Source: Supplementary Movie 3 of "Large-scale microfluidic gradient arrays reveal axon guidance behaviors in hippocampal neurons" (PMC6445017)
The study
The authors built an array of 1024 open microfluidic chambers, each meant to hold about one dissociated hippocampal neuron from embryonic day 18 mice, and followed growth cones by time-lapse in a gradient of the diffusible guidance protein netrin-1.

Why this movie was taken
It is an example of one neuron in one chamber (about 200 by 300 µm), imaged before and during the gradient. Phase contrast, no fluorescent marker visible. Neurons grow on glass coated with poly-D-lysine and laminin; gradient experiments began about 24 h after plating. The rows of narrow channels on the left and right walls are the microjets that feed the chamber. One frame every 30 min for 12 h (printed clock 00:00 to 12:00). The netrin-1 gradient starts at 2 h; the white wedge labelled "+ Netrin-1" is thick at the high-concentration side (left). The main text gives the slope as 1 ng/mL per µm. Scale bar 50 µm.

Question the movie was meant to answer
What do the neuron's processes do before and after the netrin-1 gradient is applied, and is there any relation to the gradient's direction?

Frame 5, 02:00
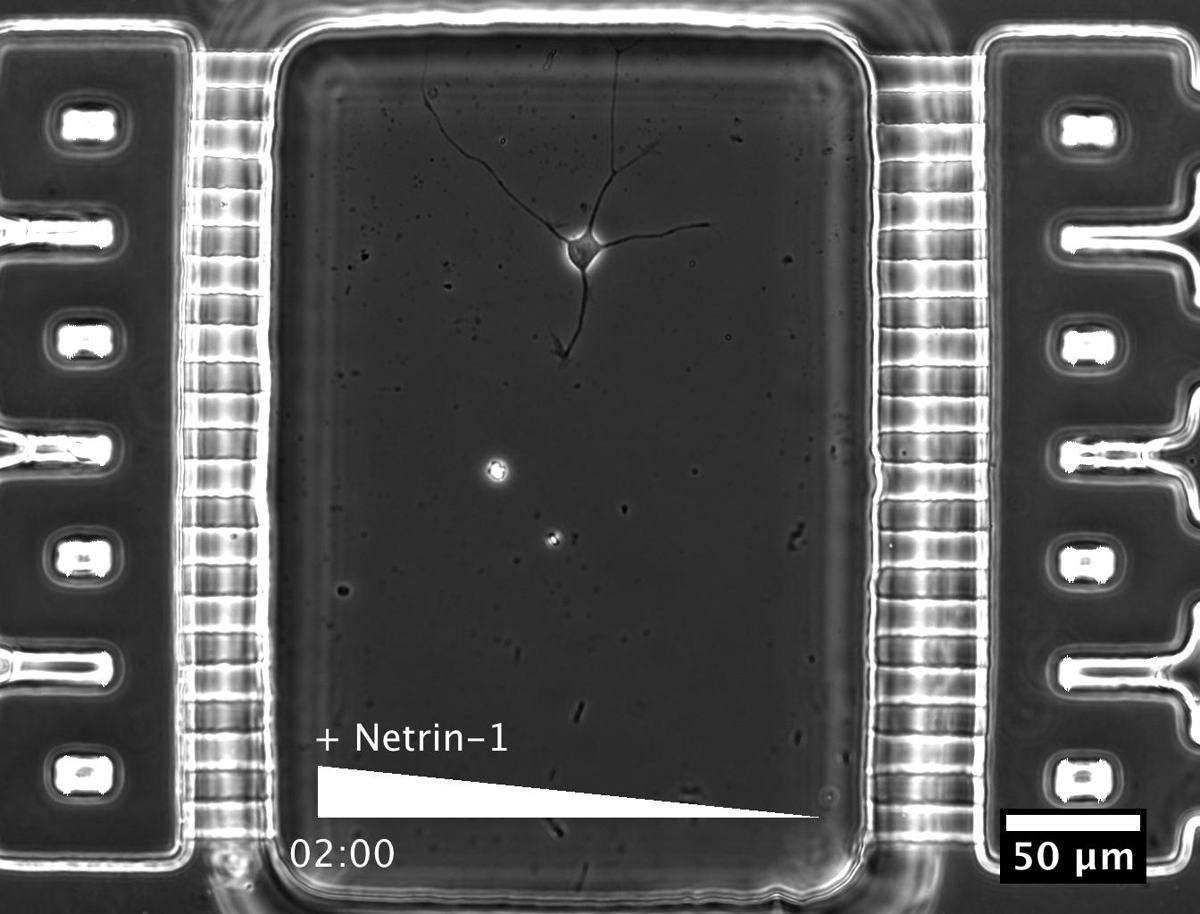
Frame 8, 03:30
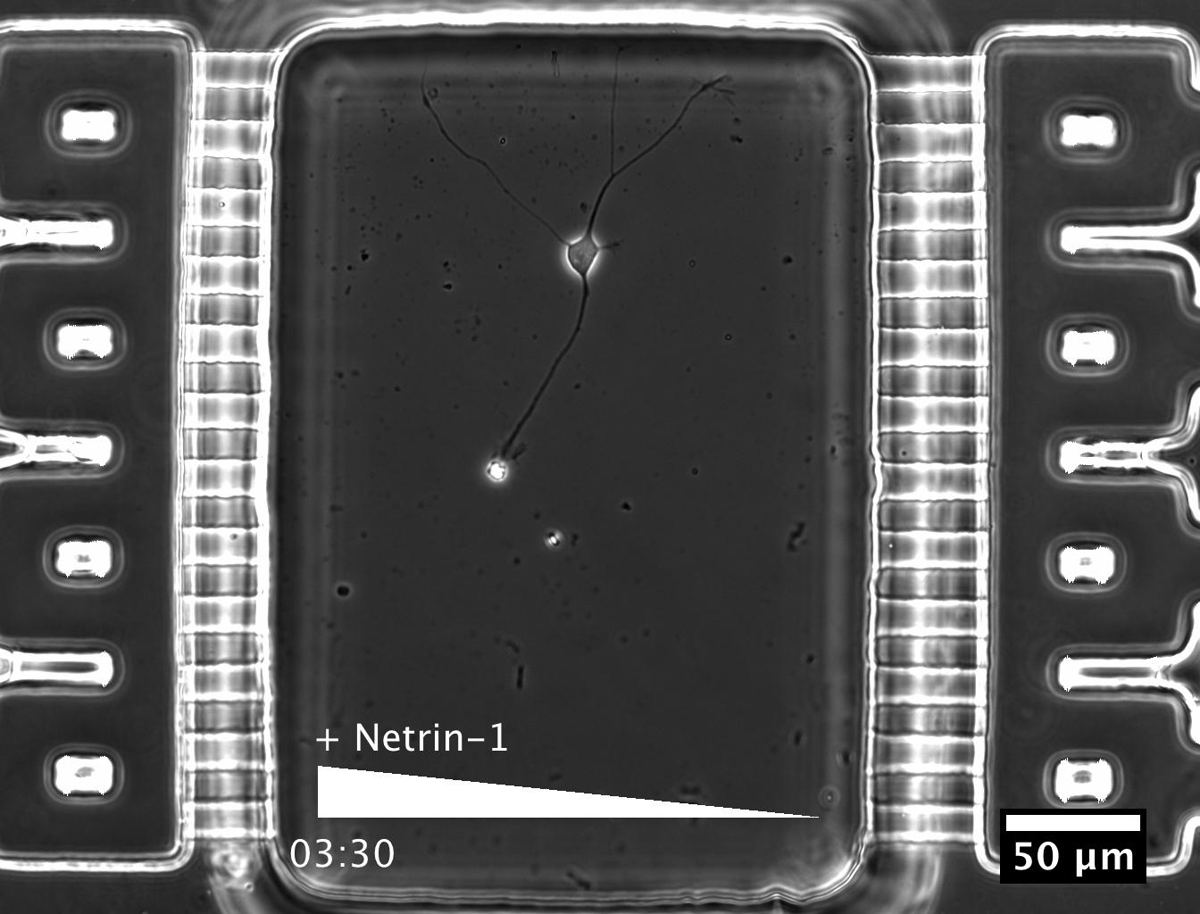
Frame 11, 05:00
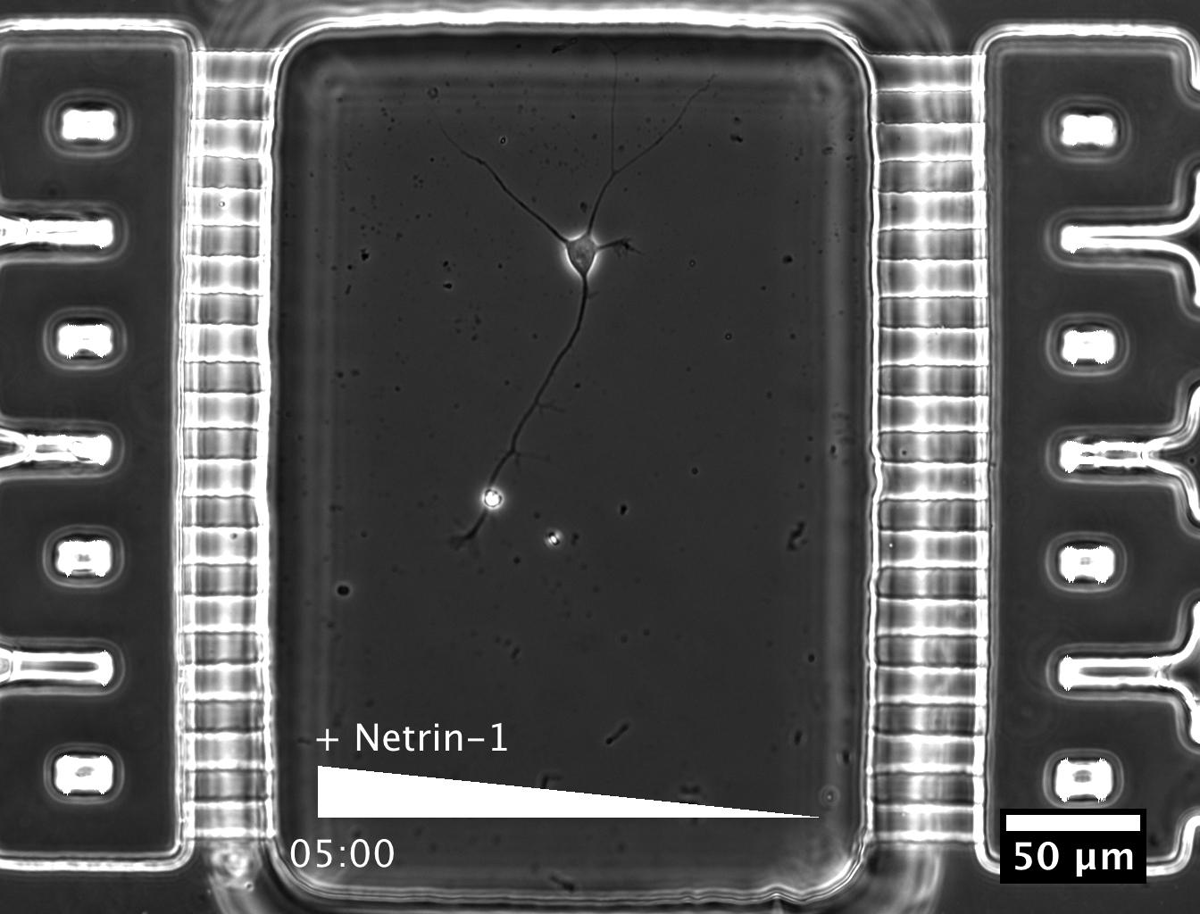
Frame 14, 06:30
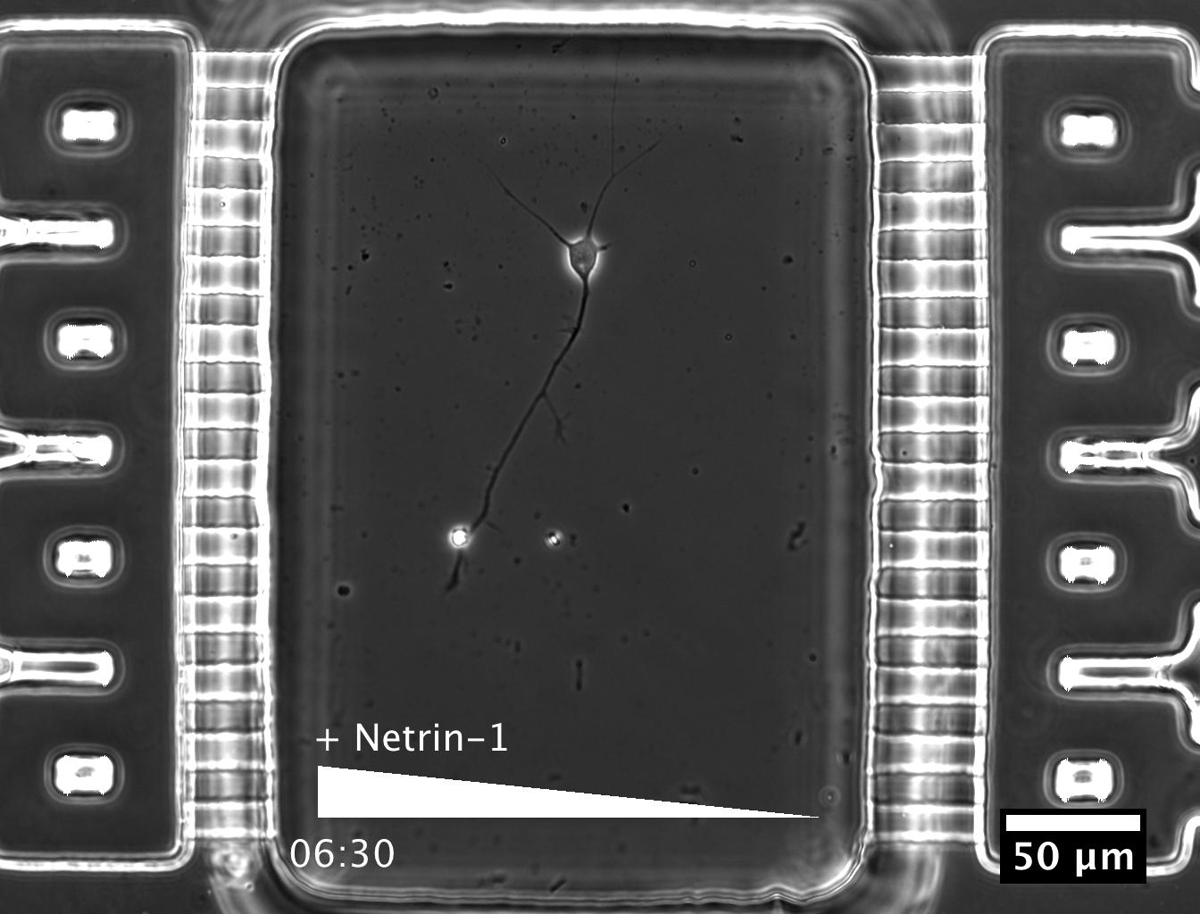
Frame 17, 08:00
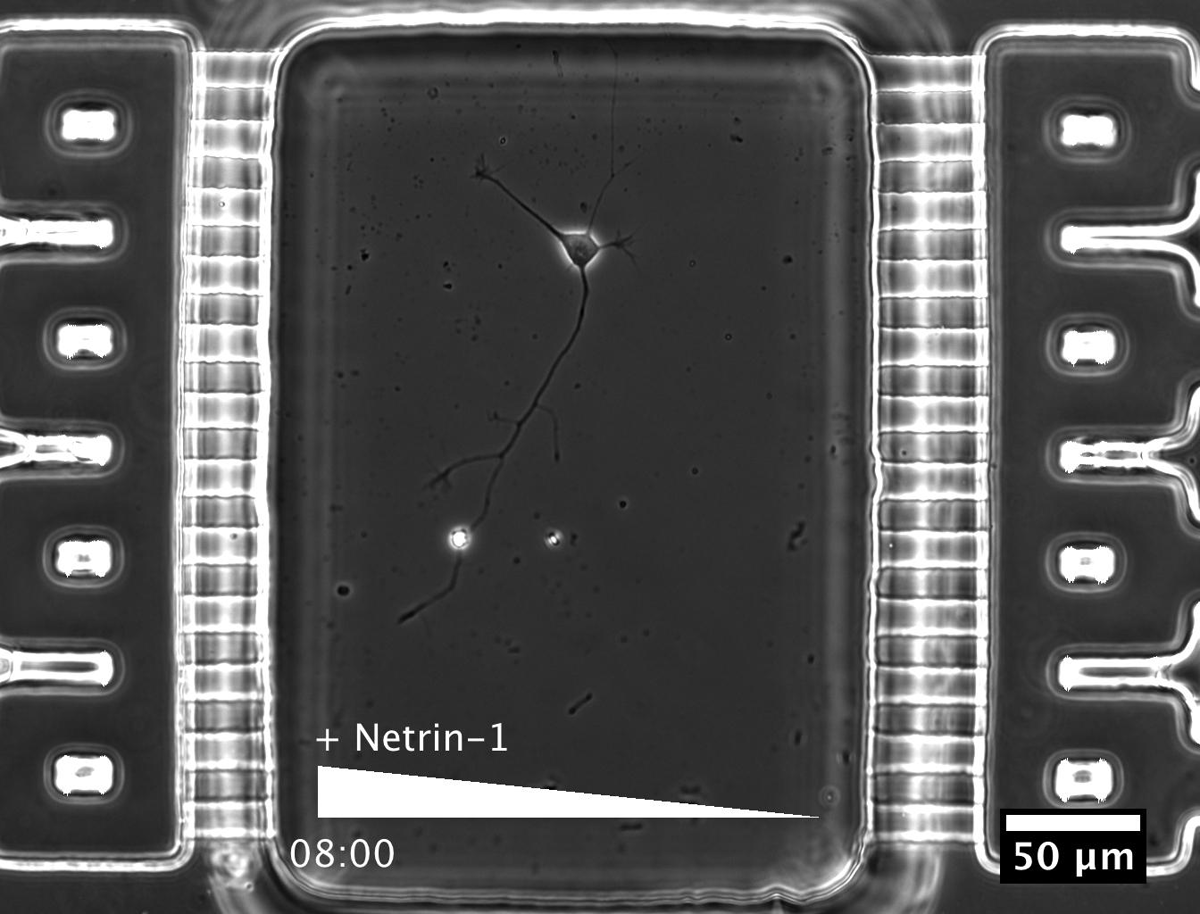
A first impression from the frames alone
The growth cone frees a settled body, draws it back toward the soma, then carries it forward about 20 µm behind the tip and leaves it fixed in a new place. Seen: the body is immobile for 3.5 h, shifts several micrometres toward the soma by 04:00, then moves forward about 30 µm by 06:30 while staying roughly 20 µm behind the tip. It then stays still through tip turning, retraction and thinning. Established: cargo bound to a growth cone surface can be drawn rearward by actin retrograde flow. Inference: the forward phase makes the body an accidental marker on the shaft. Constant spacing behind an advancing tip suggests that the distal shaft itself slid forward, rather than new axon being added only at the tip. Active surface transport is an alternative. The later immobility suggests that the body re-attached to the glass or that forward shaft movement ended.

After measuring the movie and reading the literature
Growing nerve process picks up and relocates debris
In one neuron, a growing nerve process touched a bright 8-micrometre body resting on the glass, after which the body moved about 7 micrometres back toward the cell, then about 36 micrometres forward behind the growing tip, and then stayed put.

The mechanism cannot be decided from this movie. The test it needs, whether the shaft beside the body moves with it, was run and was inconclusive. What can be said is descriptive, and rests on one body, one neurite and one contact.

A bright round body about 8 µm wide lies on the glass in the path of a new hippocampal process. It moves less than 0.3 µm in 3.5 h. At 03:30 the growth cone touches it. By 04:00 the growth cone has passed and the body is 6.8 µm nearer the soma. Over the next 2.5 h it moves 35.6 µm forward along the neurite, then stays within 1 µm for 5.5 h. Drift is under 0.65 px and a nearby particle stays still. Modelled surface flow at mid-chamber is close to zero. The observation is real, except that the spacing behind the growth cone is 11-17 µm and variable, not a constant 20 µm.

The first reader inferred that the distal shaft slid forward carrying the body. Some evidence agrees: shaft marks near the soma stay fixed while one kink behind the body moves distally, and late in the ride the body advanced 5.3 µm without turning. Other evidence disagrees: in one interval the body, kink and growth cone moved about 25, 11 and 8 px; body and tip steps are not significantly correlated (r 0.41, n 5); and the body's pattern changed in the first four steps, which suggests slipping or rolling. I give shaft flow about 45% and surface sliding or rolling about 35%, possibly mixed.

The final stop looks more like re-attachment to glass than an end to shaft movement, since one branch base moved distally afterwards. But another later moved back, and branch bases can zipper, so this too is tentative.

The other two movies give no repeat and no real test. In Movie 1 a neurite passes close to a body that stays; in Movie 2 a loose body wanders untouched.

The source paper, in the text, data figures and supplement pages examined, reports tip speed and turning and never the body. The nearest paper opened, PMC11524947, already states that beads bound outside axons move forward with mitochondria and microtubules as axons elongate, and hippocampal growth cones are known to push and pull beads. What remains new is one natural sequence of pick-up, reversal, carriage and deposit. It is a nice illustration of known behaviour, does not prove a mechanism, and nothing links it to netrin-1.

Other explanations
1. Sliding or rolling of the body along the neurite surface, with or without motor coupling: about 35%. For: unequal movement in frames 11-12, uncorrelated steps, changed pattern. Against: pattern locked while moving in frames 13-14. A mixture with shaft movement is plausible.

2. Towing by the growth cone through adhesion or membrane tension: about 15%. For: the body stays 11-17 µm behind the tip. Against: body and tip steps do not correlate, and the tip moves on while the body stays.

3. Chamber flow or free drift: about 3%. For: a loose body in Movie 2 moves without contact. Against: the neighbour is fixed, onset is at contact, path is back then forward along the neurite; the modelled left-right surface flow is close to zero at mid-chamber (Figure S2).

4. Self-moving cell: about 2%. Against: still for 3.5 h before and 5.5 h after.

5. Stage drift: excluded by registration.

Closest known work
Nearest opened: PMC11524947 (passages). It states that beads bound to the outside of axons, docked mitochondria, microtubules and phase-dense objects move with similar velocity profiles during elongation, citing Lamoureux 2010 and Athamneh 2017, with the proximal axon still; its abstract includes rat hippocampal axons. Same: an external object moves forward with a growing distal process. Differs: chosen markers and modelling; ours is one natural body with a rearward step and a deposit.

PMC5544698 (passages): bulk advance at 1-100 µm/h in chick and Aplysia; our body averages about 14 µm/h. Internal markers.

PMC6275320 (passages): review; external beads and branch points move like docked mitochondria; also says bulk advance rarely matches growth-cone advance over 10-min intervals, so uneven steps do not exclude shaft flow.

PMC3823856 (passages): Drosophila; restates that cortex-bound beads and branch points advance.

PMC3749134 (passages): hippocampal filopodia and lamellipodia push trapped beads, and filopodia can seal on and pull them back. Differs: short scale, no carriage along a shaft.

PMC9635824 (opened, only references returned; abstract): rearward microtubule flow in neurites, slowing in the axon.

Not opened: Lamoureux 2010. Left as new: only the single sequence of pick-up, reversal, carriage and deposit of a settled 8 µm body; not found in 10 searches.

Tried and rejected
Stage drift: rejected. Constant 20 µm spacing: rejected. Rigid co-movement of body, shaft and tip: not upheld in frames 11-12. Body-tip step correlation: r 0.41, p 0.49, n 5, does not support coupling. Automatic shaft-texture tracking: control passed, real data inconclusive. Body rotation: confounded by the crossing neurite. Repeat in other movies: 0 of 2, neither a real test. Not possible here: 1-2 min imaging, labelled mitochondria, myosin inhibitor.

